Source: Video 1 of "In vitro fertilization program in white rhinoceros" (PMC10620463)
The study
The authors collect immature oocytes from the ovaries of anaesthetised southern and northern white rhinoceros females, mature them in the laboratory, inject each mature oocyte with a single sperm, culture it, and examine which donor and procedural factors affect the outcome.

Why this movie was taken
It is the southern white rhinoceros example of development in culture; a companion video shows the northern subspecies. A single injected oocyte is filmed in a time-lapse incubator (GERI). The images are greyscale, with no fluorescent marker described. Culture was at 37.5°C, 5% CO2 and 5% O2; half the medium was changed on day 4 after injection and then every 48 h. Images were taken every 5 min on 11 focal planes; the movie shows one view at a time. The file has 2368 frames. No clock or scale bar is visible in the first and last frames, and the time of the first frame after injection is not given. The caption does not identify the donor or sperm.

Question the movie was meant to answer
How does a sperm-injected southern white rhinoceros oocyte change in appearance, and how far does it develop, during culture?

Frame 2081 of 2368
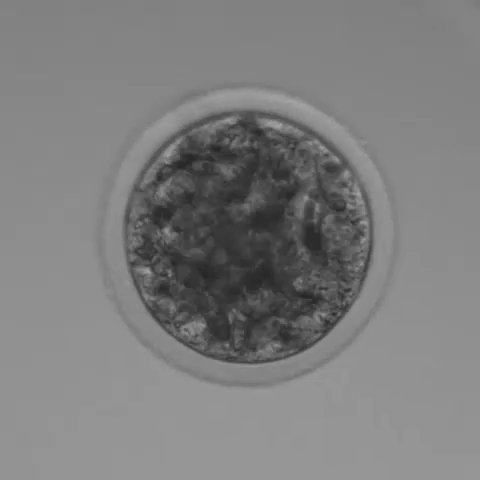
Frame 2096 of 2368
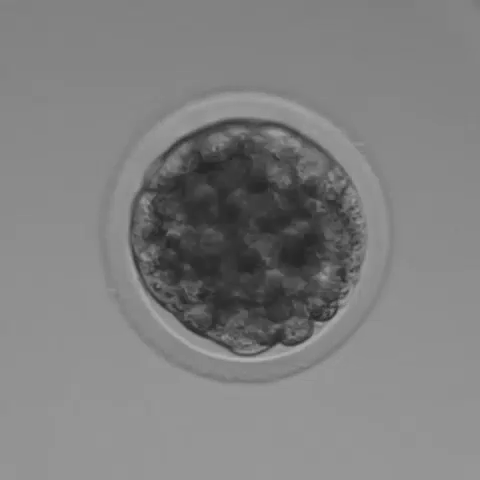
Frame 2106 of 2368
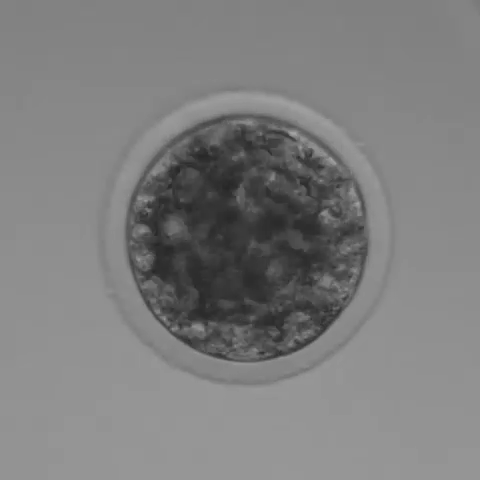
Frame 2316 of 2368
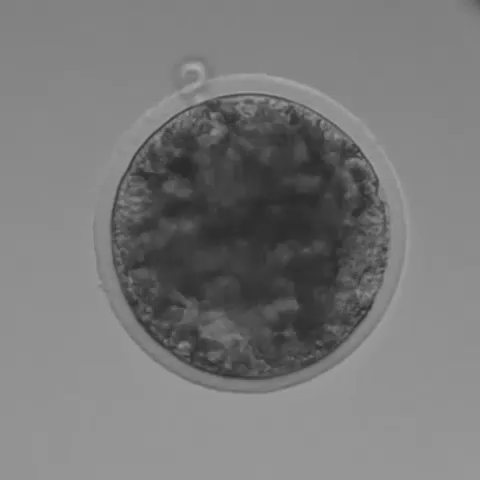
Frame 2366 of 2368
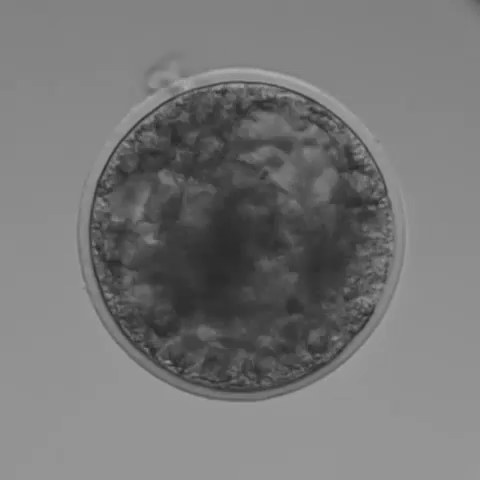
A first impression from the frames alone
A curled process appears repeatedly outside one fixed zona site while the embryo is still enclosed. A curl outside the shell at 2316 is lost from view and returns at the same site as a bead that lengthens by 2366; a faint zona patch marks the site earlier. Since it is absent at an intermediate size peak, embryo size alone does not control it. It could be trophectoderm cytoplasm or a cellular process crossing a weak channel, perhaps an early herniation route, rather than general hatching. Attached debris and focus shift remain possible.

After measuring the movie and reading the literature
Rhino blastocyst squeezes material through one shell spot
In one film of a sperm-injected white rhino embryo, material appears outside the still-closed shell twice at a spot that was already marked from the first frames, which would fit leakage through a hole such as the one drilled for sperm injection, although the hole itself was not shown.

The tests that would settle this could not be run: no focal stack, injection record, stain or undrilled embryo is available. What follows rests on one southern embryo with two episodes and one northern embryo.

The first reader's observation stands. A curl appears outside the upper-left zona at frame 2317, becomes a bead at 2321, breaks into pieces as the embryo shrinks at 2325, and is gone from 2329 to 2353. A bead within the zona at 2357 is followed by a process outside at 2361 and 2365. Signal outside the zona rises at this site and not in the control sector.

Embryo size is not enough to explain it. The body is present in 5 of 7 frames with radius 142 px or more, and at only 2 of 6 late size maxima. This speaks against a simple pressure valve; plugging, resealing or loss of a fragment may intervene, but none was tested.

The new measurement concerns the site. The faint zona patch is not late: it lies at 111.5-112 degrees in 14 of 14 epochs from the first 24 frames onward, and is the only patch of that darkness round the zona in 5 of 5 epochs searched. Both episodes leave there. The weak site therefore seems to predate cleavage. The Methods say the zona was cut by piezo drilling, so an unsealed injection hole is the simplest cause. It is not proven: a different, beaded mark near 198 degrees could also be the injection track, and nothing leaves there.

The northern embryo also puts material outside a closed zona at one site, from frame 1841. It differs in two ways: the mass accumulates instead of coming and going, and no earlier zona mark could be found. It supports extrusion, not the specific mechanism.

The material may be trophectoderm, or excluded fragments, which were present in the perivitelline space earlier in both movies. Withdrawal and floating away look the same here. Focus change is less likely, because the patch stays visible while nothing is outside.

The passages searched in the source paper do not mention this, and Figure 2, the only figure of embryos by caption, does not show it. The kind of event is known: human blastocysts herniate through an injection slit (reporting Inoue 2019, which I could not open), and a mouse cell mass can emerge and stall at a 5 micrometre piezo hole. What remains new is a rhinoceros example with a site traceable from the start. That is modest, but practical for embryos that are frozen at this stage.

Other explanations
1. Excluded cells or fragments pushed out by the same route (0.4 for content). For: bright rounded bodies in the perivitelline space at 1717-1816; northern fragments near its later exit side at 1611-1801. Against: none seen beneath the site just before 2317. Needs DNA and membrane stain: cannot be run.
2. Attached or drifting debris (0.1). For: it vanishes for 7 kept frames; a broken piece could float off after 2325. Against: it returns at the same mark, with a bead within the zona first.
3. Focus or plane change (0.07). For: plane is not recorded, and the late frames do change in appearance. Against: the patch stays visible at 2329-2353 with nothing outside. Needs the stack: cannot be run.
4. Local lysis at natural hatching, or a projection through intact zona (0.15 with any other cause). For: the patch may be a surface feature, not a hole. Against: it predates cleavage.
5. Compression artefact: affects detail (blocky at 2325), not presence, in 6 sampled frames.

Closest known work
Nearest opened: PMC8933899 (passages). Human; it says the injection pipette leaves a small zona hole, and that a cited study (Inoue 2019) saw a small slit with herniated trophectoderm cells in some ICSI blastocysts. Same: injection opening, local herniation. Left as new: a rhinoceros example, a zona mark traceable from the first frames, and a body that comes and goes. Inoue 2019 was searched for, not found, so not opened, and may already show the last of these.
PMC5911372 (opened): mouse; through a 5 micrometre piezo hole a small cell mass emerged and stopped, and the embryo hatched elsewhere.
PMC3606362 (opened): mouse; 10 micrometre holes, earlier hatching, more entrapment.
PMC8564066 (opened): mouse; piezo holes and hatching rates.
PMC5383253 (opened): mouse; collapse of the part outside the zona.
PMC10310642 (opened): human; debris left in the zona.
No rhinoceros report came up in one search.

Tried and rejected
Size as sole control: rejected (2 of 7 frames at 142 px or more lack the body; 4 of 6 size maxima lack it). Late formation of the patch: rejected, present in 14 of 14 epochs. Patch as one of many: rejected, the only one in 5 of 5 full-circle searches, though the beaded mark near 198 deg is not detected by that measure. Circle-fit area: discarded, wrong edge. Northern pre-existing mark: not found among many specks. Registration to the injection point: cannot be run.

